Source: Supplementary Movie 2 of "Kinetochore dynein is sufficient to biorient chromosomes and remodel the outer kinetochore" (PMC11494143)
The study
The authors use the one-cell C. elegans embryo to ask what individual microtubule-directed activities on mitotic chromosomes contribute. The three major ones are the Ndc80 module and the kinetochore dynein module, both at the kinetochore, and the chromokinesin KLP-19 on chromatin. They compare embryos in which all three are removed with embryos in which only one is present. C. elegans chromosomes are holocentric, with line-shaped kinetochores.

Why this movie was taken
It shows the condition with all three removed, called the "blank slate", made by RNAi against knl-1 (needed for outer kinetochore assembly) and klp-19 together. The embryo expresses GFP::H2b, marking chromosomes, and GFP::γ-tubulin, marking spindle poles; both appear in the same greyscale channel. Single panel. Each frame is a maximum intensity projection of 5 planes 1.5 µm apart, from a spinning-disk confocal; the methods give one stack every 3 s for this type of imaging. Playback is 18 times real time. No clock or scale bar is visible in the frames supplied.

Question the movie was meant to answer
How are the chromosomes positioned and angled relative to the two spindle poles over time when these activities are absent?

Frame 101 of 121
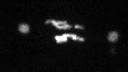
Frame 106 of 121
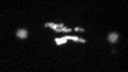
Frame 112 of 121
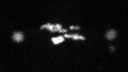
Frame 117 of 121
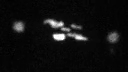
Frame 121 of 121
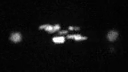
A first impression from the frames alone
A whole chromosome strand slides lengthwise toward one pole during rocking. Seen: between about frames 101 and 121 the strand's leading tip gets closer to the nearer pole by roughly a tenth, while pole spacing grows by about 8%. This reverses the slow widening of that gap over frames 83-101. From frame 96 to 121 both ends of the strand shift by a similar amount relative to the spindle midpoint, so it translates rather than just lengthening by tilt. The bright block and the isolated upper rod on the same side keep nearly constant offsets from the midpoint. The earlier notes called this lagging, but it is also a small net approach to a pole. Known: in C. elegans anaphase, central-spindle microtubules can push chromosomes apart. Inference: outward sliding of midzone microtubules may carry an intact strand without kinetochores, or the strand may be tethered to one half-spindle while the other pole moves away. Its timing with rocking hints at an anaphase-linked change.

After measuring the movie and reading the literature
Chromosome pair without kinetochores drifts along spindle
In one worm embryo stripped of its main chromosome-moving machinery, an end-to-end pair of chromosomes slides about a micrometre toward one spindle pole late in division; a neighbouring clump had shifted toward the other pole earlier, so this may be the loose drifting of unattached chromosomes, and its cause is untested.

First, what cannot be tested: this is one strand in the only blank-slate movie available, in projection, without a microtubule marker. The movement is seen; its cause is not.

In this embryo, RNAi removes outer kinetochores and the chromokinesin KLP-19. The first reader saw a two-rod strand slide lengthwise toward one pole. The pixels support this. Between frames 101 and 121 the tip moves 6.2 px (about 1.3 µm by my estimate) from the spindle midpoint, pole spacing grows 7.8%, and the tip-to-pole gap shrinks from 28.9 to 26.1 px. The trailing end follows and there is no net lengthening, although that end is partly hidden early on. Tip scatter is about 0.4 px.

Simple artefacts do not explain it. The axis rocks back and forth while the tip advances one way (slope -0.05 px/deg), and pure stretching predicts only about 17 px. The upper rod shares a brief early outward excursion, so 1-2 px may be common motion, and three-dimensional tilt is not fully excluded.

Only 1 of 4 tracked edges slides in this window. Earlier, the bright block's outer edge shifted 5.5 px toward the opposite pole over frames 72-92, also closing its gap, and the upper rod moved up to 4 px inward. So independent axial shifts occur before vigorous rocking. More than half of the strand's shift matches half-spindle growth. I favour passive drift of unattached, microtubule-parallel chromosomes, at about 0.5. Three things count against it: the strand's shift is the largest measured, the two largest shifts are both outward, and part of the block's shift may be compaction. Outward microtubule sliding stays at about 0.25.

The chromokinesin-only, Ndc80-only and dynein-only movies show no comparable late slide (0 of 3), but rods are hard to follow there; the dynein-only movie has an earlier poleward approach with dynein present.

The paper partly contains this. Fig 1c appears to show this embryo with the strand touching the block at 180 s and separated, nearer the pole, at 240 s. Fig 1d shows average spread in seven embryos rising about 1.2 µm late. The text says only that chromosomes stay dispersed, lie parallel and are probably pushed passively. The nearest opened precedent is lengthwise sliding of fly acentric fragments; worm oocytes move chromosomes along lateral bundles without kinetochores.

What is left is narrow: one measured slide in one mitotic embryo. Per-chromosome tracks in the authors' seven embryos would show whether such slides recur and contribute to the late widening (inference).

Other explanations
1. Outward microtubule sliding or flow (central spindle or midzone) carries the strand (about 0.25). For: rocking and elongation period, outward direction, gap closing, block also moved outward, late average widening in Fig 1d. Against: 3 of 4 tracked edges do not make a comparable shift in frames 101-121; a similar block shift precedes rocking. Untested: no microtubule marker.

2. Tether to the right half-spindle while the left pole leaves (about 0.1). For: right pole and strand stay roughly in place in the image while the left pole recedes. Against: a pure tether keeps the gap constant, but it closes 2.8 px (about 7 times single-frame scatter) after widening before frame 101.

3. Pitch, depth, midpoint or overlap artefact (about 0.1). For: projection of 5 planes; right pole dimmer late; upper rod shares the first 1-2 px. Against: in-plane angle swings back and forth (5.2, -2.0, 7.4, -1.0 degrees) while the tip advances one way; detrended slope -0.05 px/deg, although rank correlation is -0.32; pole spacing grows smoothly. Three-dimensional tracking cannot be run.

4. Cohesion loss lets sisters slip lengthwise (about 0.05). Rod brightness and overlap change, but both rods move together and sisters are not resolved.

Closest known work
Nearest opened paper outside the source: PMC7886193 (passages read). Drosophila acentric fragments lie parallel to the spindle, travel tip-first, and in 49% of 45 cases sisters slide past one another; plus-end dynamics and lateral contacts proposed. Same: kinetochore-free chromatin moving lengthwise. Differs: fragments, sisters separate, fly neuroblasts.

PMC11494143 (source, opened): same condition, apparently same embryo; shows the displaced strand and average late widening without naming a slide.

PMC4481507 (opened, passages): C. elegans oocyte chromosomes move poleward along lateral bundles without kinetochores, with dynein. Differs: meiosis, acentrosomal, coordinated.

PMC12621997 (opened, passages): C. elegans zygote anaphase A-like poleward movement by KLP-7, opposed by KLP-18, affected by central-spindle tension. Differs: passages concern segregating chromosomes.

PMC5684144 (abstract only): microtubule pushing separates oocyte chromosomes.

Left as new: one whole-strand lengthwise slide with small net pole approach in one knl-1 + klp-19 mitotic embryo, measured relative to both poles. Nothing about mechanism.

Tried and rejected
- Threshold dependence: three levels gave the same shift.
- Rocking projection: slope -0.05 px/deg, rank correlation -0.32; too small for 6 px.
- Proportional stretch: predicts about 17 px, observed 22.
- Lengthening: no net increase, 21.8 to 19.8 px, noisy range 19.8-24.5.
- Block segmentation failed at frames 101-107, where block and strand merge; the outer edge was used instead.
- Whole-strand intensity not used: the window fills as the strand moves in.
- Uniqueness of the slide to the rocking period: not supported, earlier block shift.
- Not run because the material does not exist here: second blank-slate embryo, z-stacks, microtubule marker, central-spindle perturbation.

